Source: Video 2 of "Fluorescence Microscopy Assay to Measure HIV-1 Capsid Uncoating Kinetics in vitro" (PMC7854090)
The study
The authors describe a single-particle TIRF microscopy method for following the capsid, the protein shell around the HIV-1 genome, in individual particles in vitro. The particles are non-infectious virus-like particles without envelope proteins, made in HEK-293T cells, biotinylated and immobilized on a coverslip in a microfluidic flow cell. There are no cells in the images.

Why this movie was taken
It is an example of the assay, showing a small region (80 x 60 pixels) of the full field. Left panel, GFP (green): a solution-phase content marker loaded in the particles. Middle panel, AF568 (red): cyclophilin A labeled with Alexa Fluor 568, which binds weakly and reversibly to the outside of the capsid lattice ("CypA paint"). Right panel: merge. A solution containing labeled CypA and a pore-forming protein that permeabilizes the viral membrane is injected as imaging starts. Images were acquired at 1 frame per second; the camera scale given for the microscope is 86 nm per pixel. No clock or scale bar is visible in the frames supplied.

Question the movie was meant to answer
How do the GFP and CypA signals of individual particles change over time, and do particles differ from one another?

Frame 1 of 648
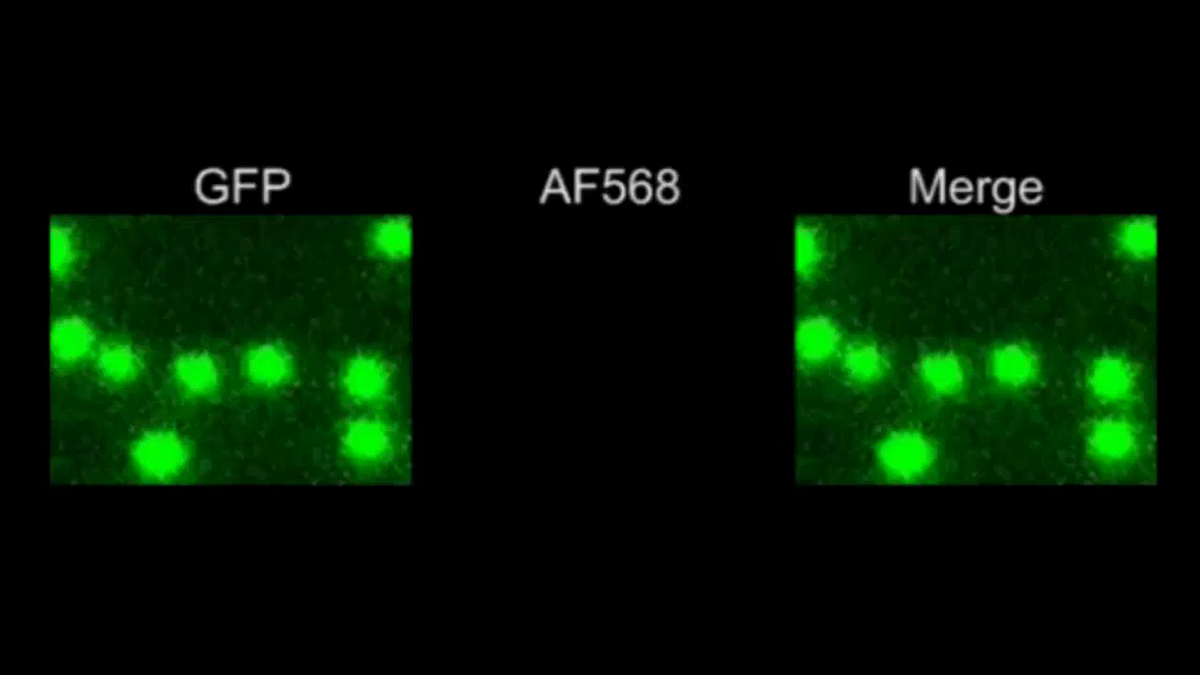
Each immobilized particle is a nested container: a lipid membrane encloses soluble GFP, and within it a mature particle should hold a capsid, the CA-protein lattice around the viral genome. In other work with such particles, most GFP lies between membrane and capsid, while a small fraction is trapped inside the capsid. The pore-forming protein should therefore open the particles in steps. Membrane permeabilization would release the outer GFP and admit labeled CypA, which exchanges rapidly on and off exposed loops of CA, so its signal tracks how much lattice remains. A capsid that later opens would lose its trapped GFP, and lattice disassembly would then remove the CypA sites. In cells, the capsid shields reverse transcription and engages host factors, so when and how it fails matters.

At this point the membranes are evidently still sealed: about nine particles, some cut by the field edge, are bright with GFP, and no CypA signal is detectable at any of them or in the surrounding solution, so the injected mix has probably not arrived. GFP brightness is near the display limit, hiding differences in loading, and the diffraction-blurred spots do not report virion size. GFP cannot yet show which particles contain a capsid, or whether it is closed.

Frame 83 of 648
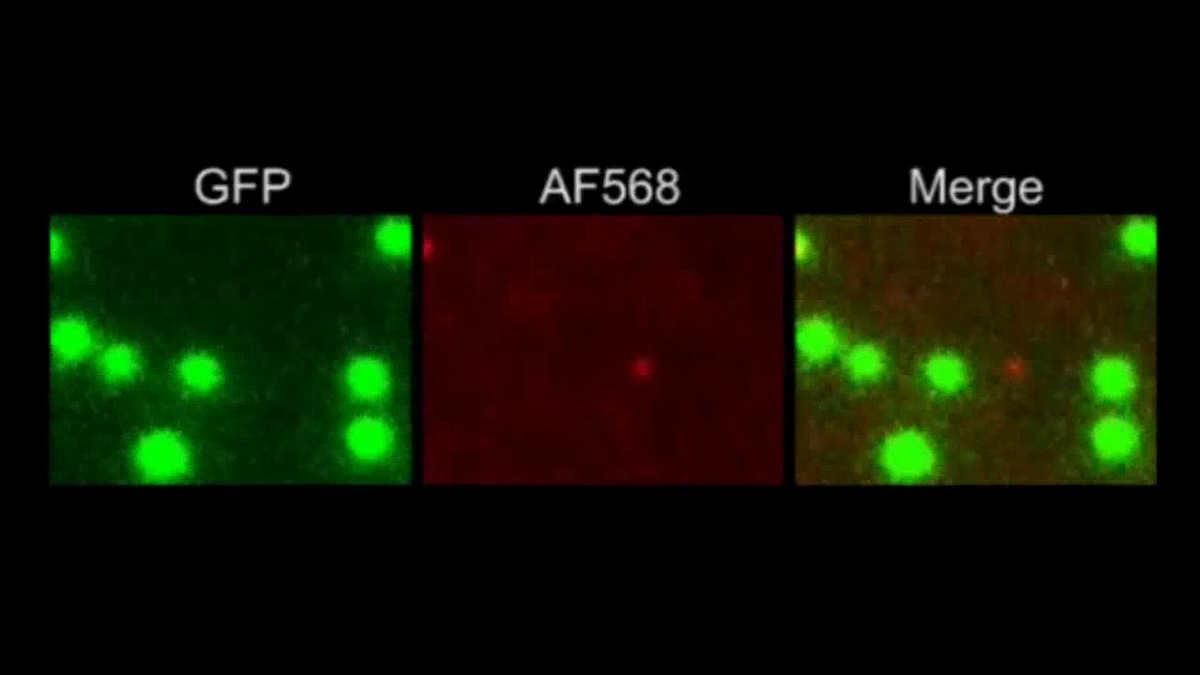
Two of the nine membranes have now been breached, exposing capsid lattice to CypA. CypA reached the chamber by frame 15, seen as a diffuse background, yet no particle gained a spot through frame 56, so sealed membranes kept it out. Between frames 65 and 67 the particle cut by the upper-left edge lost GFP and began to bind CypA. The right-hand member of the central pair did the same between frames 77 and 79. GFP escaping as CypA enters is what a membrane pore should produce, and bleaching would not bring in CypA.

The two differ in what remains. The edge particle, seen whole in the full-field movie of the assay, keeps about half of its GFP beside its CypA. That is far more than the 13% or so typically trapped in a closed capsid (PMC6039174), so this spot may hold more than one capsid, or two particles of which only one has opened. The central one has no detectable GFP but binds CypA, so its lattice is probably already open or leaky, though too little trapped GFP to detect would look the same. The other seven still hold GFP and exclude CypA, so pore formation is not synchronous.

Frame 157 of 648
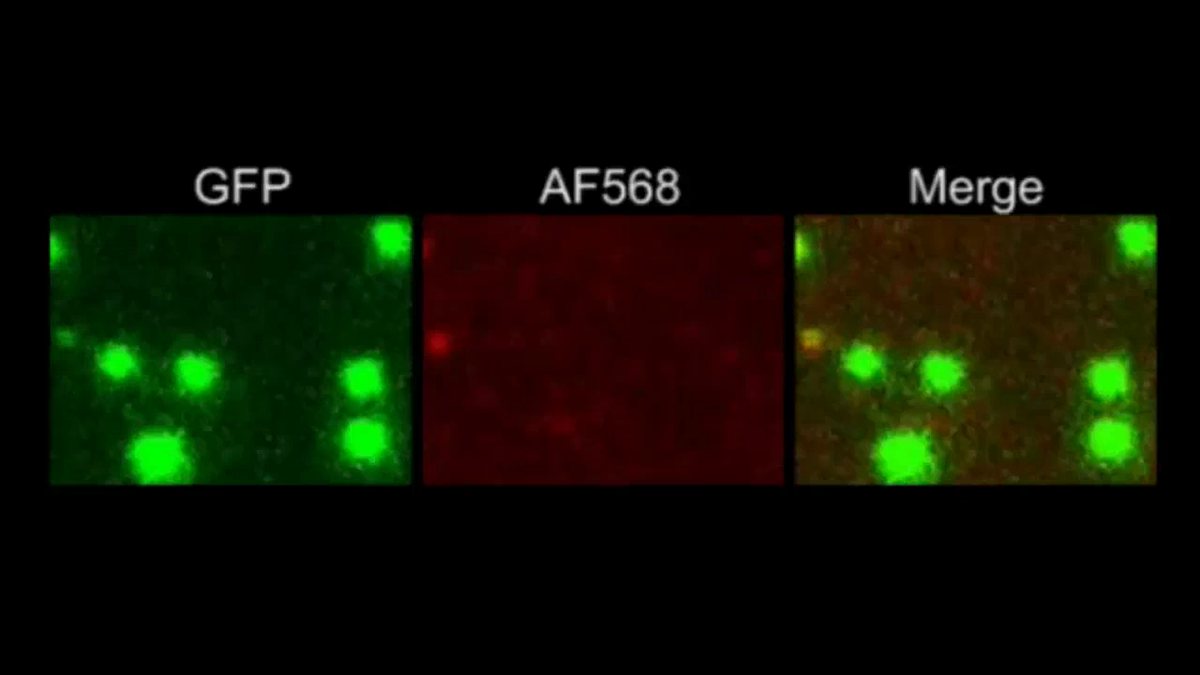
The capsid lattice in the central particle, already without detectable GFP when it first bound CypA, has now come apart. Its CypA signal is highest near frame 87, has halved by about frame 99, roughly 20 seconds after the breach, and lingers as a weak spot to about frame 133 before sinking to background by frames 145–150. CypA exchanges with solution and still binds elsewhere, so bleaching is an unlikely cause. The graded loss argues for CA subunits leaving rather than sudden detachment of the whole core. The pace fits leaky capsids in this assay, whose CypA decays with a typical half-life of 14–25 seconds (PMC6039174), and so supports the earlier reading that this capsid was already open or leaky.

A third membrane was breached between frames 125 and 127, in the large particle near the left edge. It lost most of its GFP as CypA bound, yet a weak GFP spot persists with CypA through frame 157, probably GFP inside a closed capsid. The upper-left particle also keeps GFP; its CypA fluctuates here only because the field edge cuts it, and is steady in the full-field movie. Six membranes remain sealed.

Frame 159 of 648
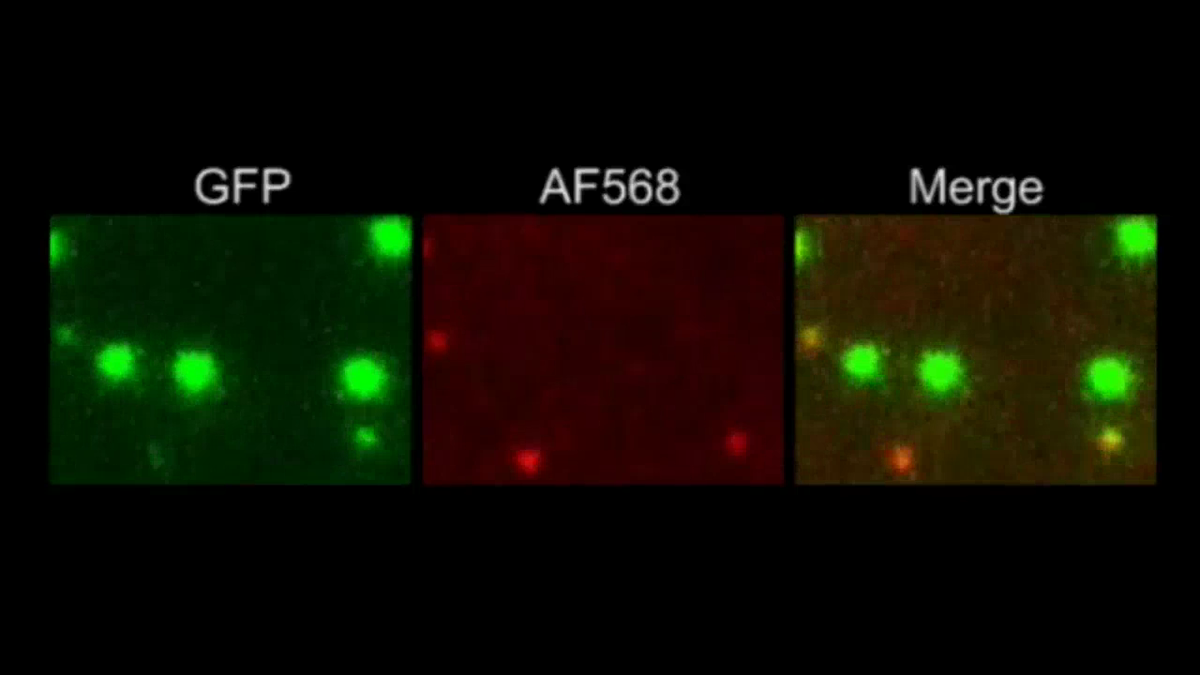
Two more membranes have been breached, those of the large bottom particle and the lower-right particle. Within two frames, about two seconds at the stated rate, both lose most of their GFP and gain a CypA spot at the same place. As in the three earlier breaches, once a pore opens GFP drains and CypA occupies its sites within seconds, faster than the lattice loss that took the central particle about a minute to complete. The slow step is therefore probably pore assembly, which differs between particles: the one just above the lower-right particle is still sealed.

The lower-right particle keeps a clear GFP remnant with its CypA, consistent with a closed capsid. The bottom one, among the brightest before, retains only a trace despite the stronger CypA signal. Its capsid may be open or may have trapped little GFP; one time point cannot tell. Four membranes remain sealed.

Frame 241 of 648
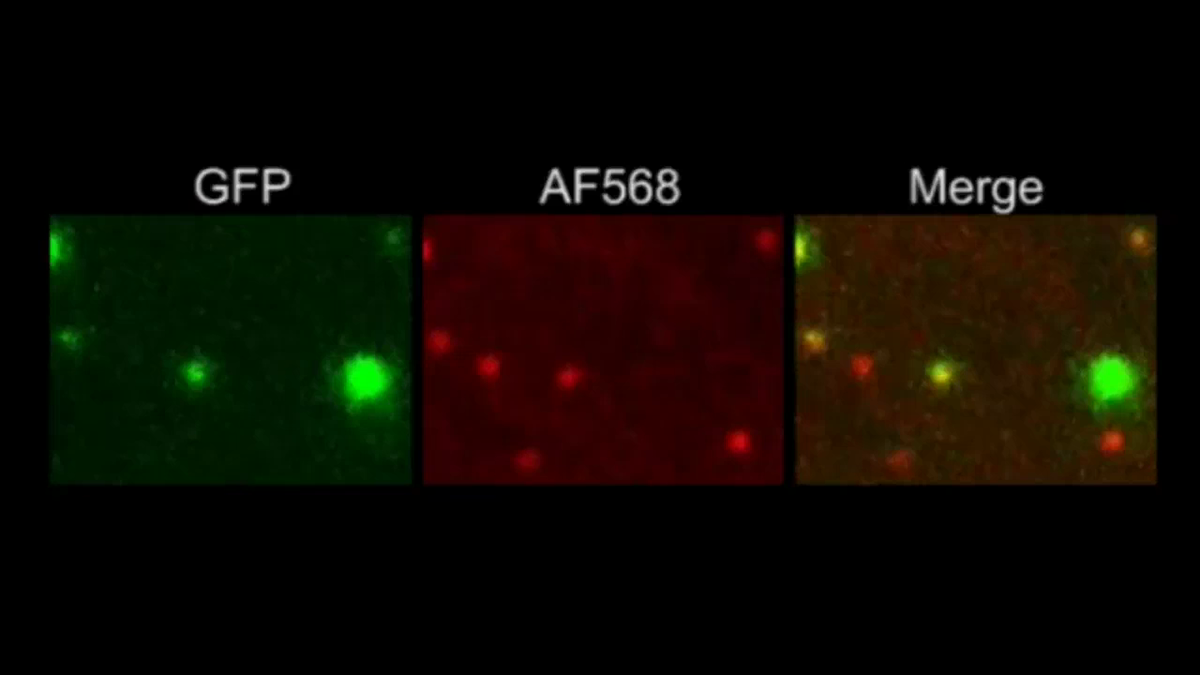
The capsid of the lower-right particle has now probably opened while most of its lattice stayed in place. Its trapped GFP, still clear at frame 173, is gone by frame 186, yet CypA stays bound through frame 241, with no sign of decline. Losing content without losing CypA sites suggests a local defect large enough for GFP to escape. Bleaching is less likely, as the left-edge particle keeps its GFP remnant under the same light.

The bottom particle's GFP trace is gone by frame 173, and its CypA dims by frame 186 but remains faintly visible, suggesting partial lattice loss. Opened capsids therefore differ in how fast they come apart.

Three more membranes were breached: the upper-right particle by frame 173, the central one by frame 200, and its left neighbour by frame 241. All bind CypA. The central particle keeps a steady GFP remnant, probably in a closed capsid; the upper-right remnant is faint; the left neighbour keeps none, so its capsid is probably leaky. Only the right-hand particle remains sealed.

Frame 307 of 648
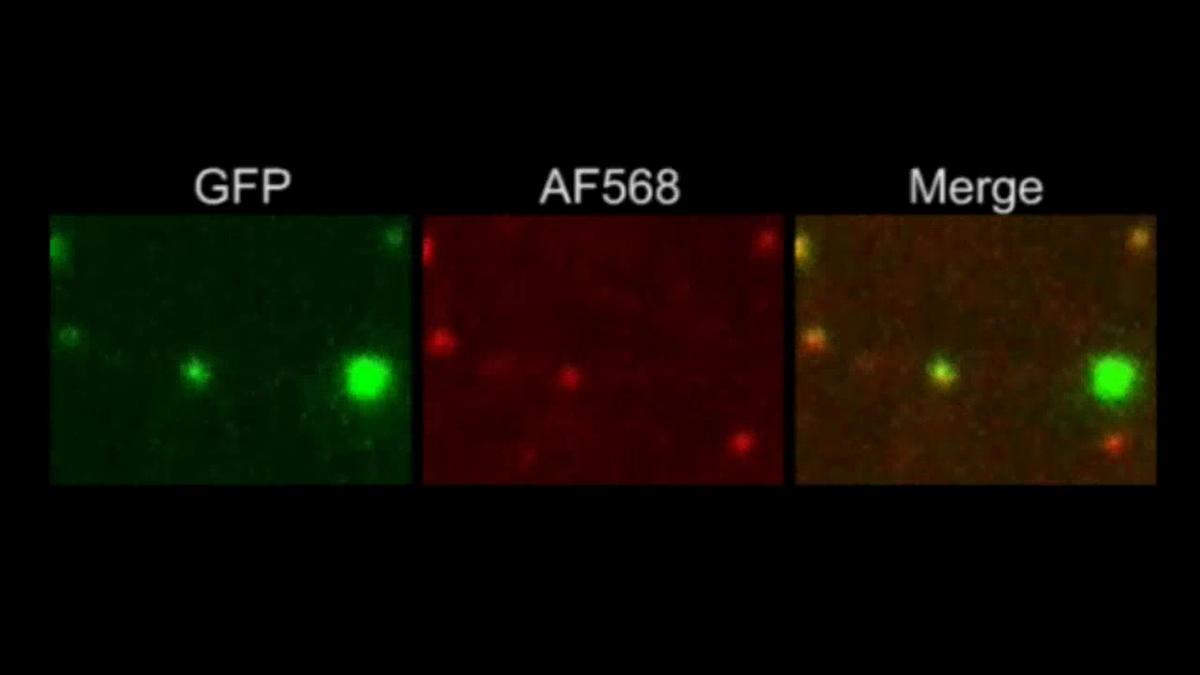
The capsid lattice of the central particle's left neighbour has now largely disappeared. After exposure by frame 241 its CypA peaks near frame 247, eases by about a third by 255, holds near that level to about 267, then falls steadily to a trace by about frame 291, barely above background. This supports the reading that its capsid was leaky: the lattice lost CA from within seconds of exposure and was mostly gone in under a minute, much like the first leaky capsid. The graded course favours subunits leaving, though escape of larger pieces through a damaged membrane is possible. The bottom particle lost more than half of its CypA by frame 191, held a weak signal to about frame 260, and now sinks to about a fifth of its peak, so a partial lattice there outlasted the first rapid loss.

By contrast, the lower-right capsid still binds CypA about two minutes after losing its GFP, so opening need not bring prompt disassembly. The central particle keeps both GFP and CypA, consistent with a closed capsid. The right-hand membrane remains sealed.

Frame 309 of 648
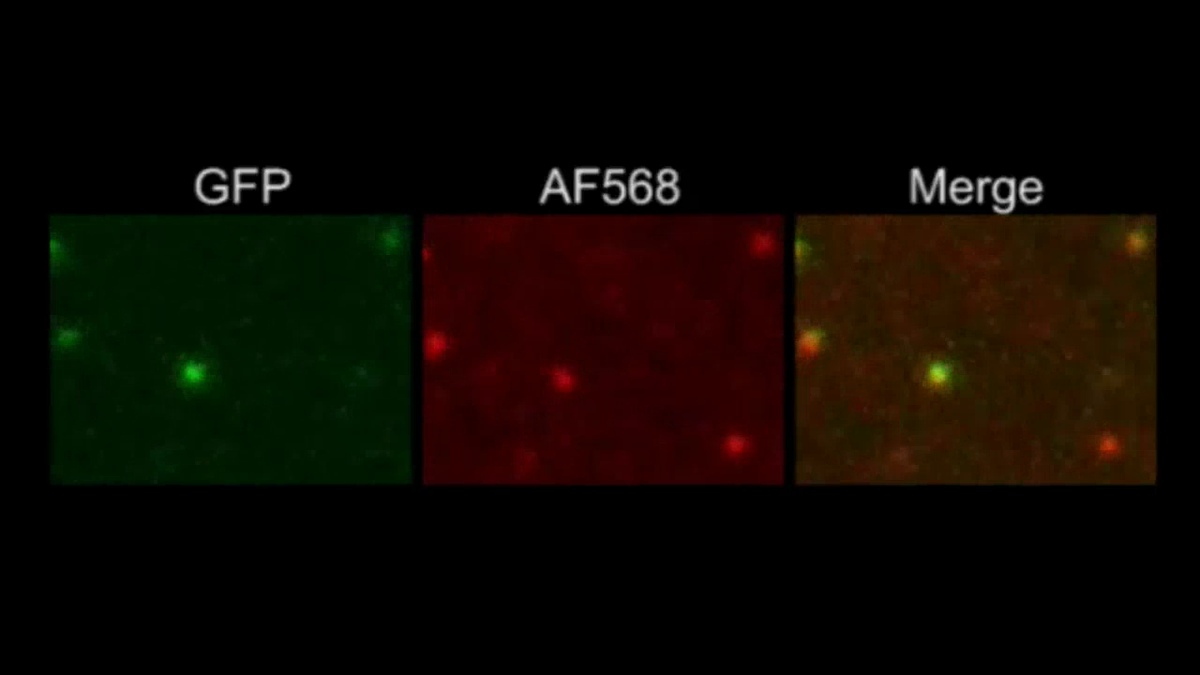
The last sealed particle, on the right, has now lost its GFP all at once, most likely because its membrane was breached. It is at full brightness at frame 307 and almost dark by frame 308, about one second at the stated rate. Any residue is barely above background, and bleaching would not single out one particle this abruptly. With no GFP retained, this particle holds no closed capsid: its lattice may be leaky, already disassembled or absent. No CypA spot is visible at frame 309, but only one or two seconds have passed and other particles took up to about six seconds to fill, so the lack of CypA cannot yet separate these possibilities, nor exclude detachment of the particle.

The central particle keeps GFP and CypA, and the lower-right capsid keeps CypA. The upper-left particle's weaker CypA at frame 309 reflects a small field shift that clips it further, not lattice loss. Its GFP, however, is really falling: in the full-field movie, where it is not clipped, GFP halves between frames 303 and 309 while CypA holds, so a capsid there has probably begun to open.

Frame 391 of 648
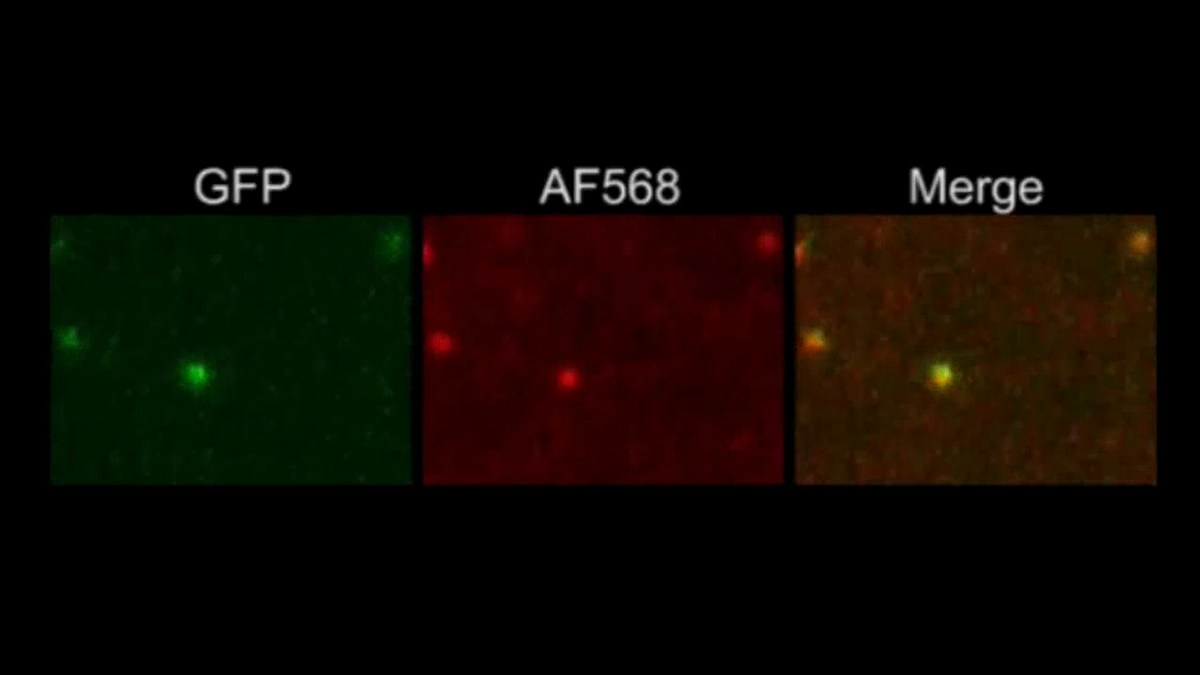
The right-hand particle did contain capsid lattice, but a short-lived one. CypA binds clearly from frame 311, about three seconds after GFP release, is halved by about frame 321 and is gone by about 335. Complete GFP loss with a brief CypA spike is the signature of a leaky capsid (PMC6039174).

The lower-right capsid, open since about frame 180, has now come apart. Its CypA drops by about a fifth near frames 300–310, holds to about 350, then fades to a trace by 391. The opened shell thus kept most of its lattice for nearly three minutes, then shed it in roughly 40 seconds. A rate-limiting defect that spreads would fit; the graded fade argues against sudden detachment.

The upper-left capsid has probably opened too. In the full-field movie its retained GFP falls over frames 303–323, too gradually for a membrane breach and with no rise in CypA. Its CypA stays level to about frame 365, then declines to about half by 391, so here too contents left before CA. The central, left-edge and upper-right particles keep both GFP and CypA, consistent with closed capsids being the stable ones.

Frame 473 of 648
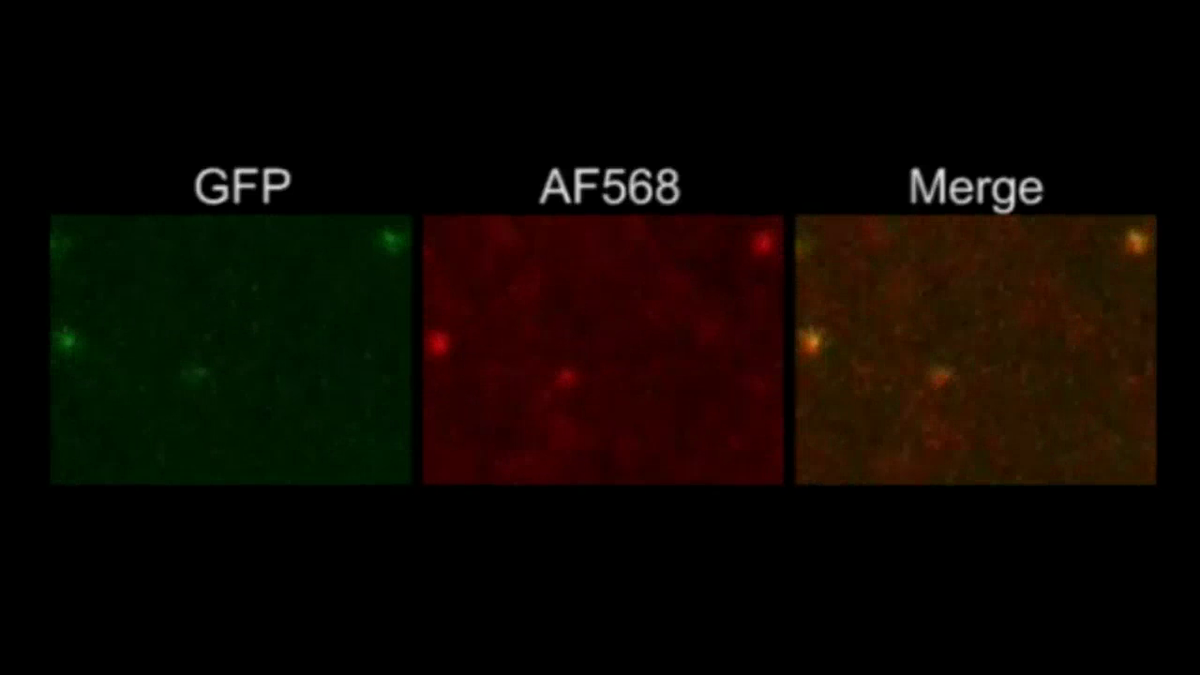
The central particle's capsid has probably opened after staying closed for more than three minutes, and its lattice is now coming apart. Its GFP drops sharply between frames 391 and 395 while CypA stays bound, so contents escaped before most CA was lost. CypA then holds to about frame 445, eases by 459 and is clearly weaker by 473. The opened lattice therefore lasted roughly a minute, against nearly three for most of the lower-right one. Where the first defect forms, or how well the remaining lattice is stabilized, may set that delay.

A faint GFP residue stays at the central particle as CypA falls. It may be GFP held outside the main capsid, for example still fused to uncleaved Gag, or a second enclosed compartment. A weak remnant alone is thus not proof of a closed capsid, which weakens that reading for the upper-right particle.

The upper-left lattice has now largely come apart: in the full-field movie its CypA falls to about a third by frame 415 and then stays as a weak residue, probably a little CA left behind. The left-edge and upper-right particles keep both signals, with no sign of lattice loss.

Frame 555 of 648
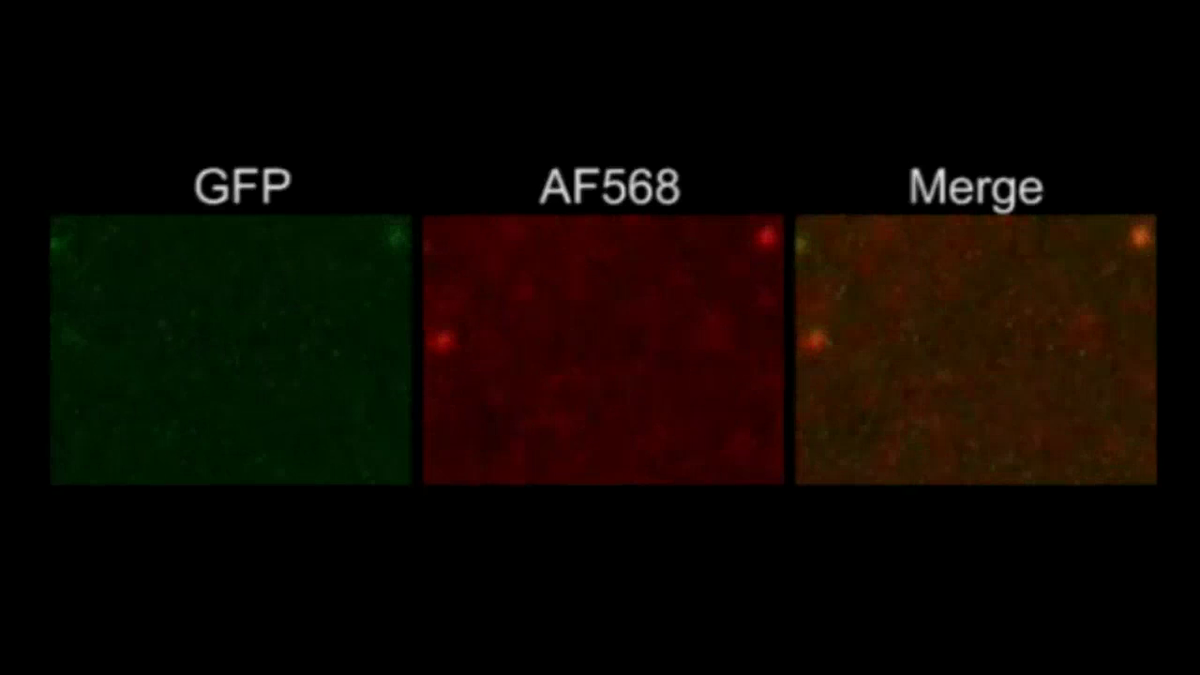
The left-edge capsid has probably opened after staying closed for nearly six minutes, while most of its lattice remains. Its GFP falls by nearly half at about frames 477–485, then drains slowly and is almost undetectable by 555. A small defect that lets GFP leak slowly would fit, although bleaching of the few molecules left could contribute, especially as the upper-right particle's weak GFP also begins to dim near frame 545. CypA stays at full strength to about frame 545, so the binding sites did not go with the contents; a slight weakening by 555 may mark the first CA loss.

The central particle's lattice has almost completely come apart. Its CypA sinks to about a quarter by frame 500 and flickers faintly after that, with little or nothing visible at 555, suggesting that the last CA patches leave slowly. Its GFP residue fades in two small steps near frames 475 and 495 as the CypA falls, so that GFP was probably held by the failing core rather than by a second intact capsid.

The upper-right particle keeps strong CypA and weak GFP; its lattice is stable, but whether it is closed remains uncertain.

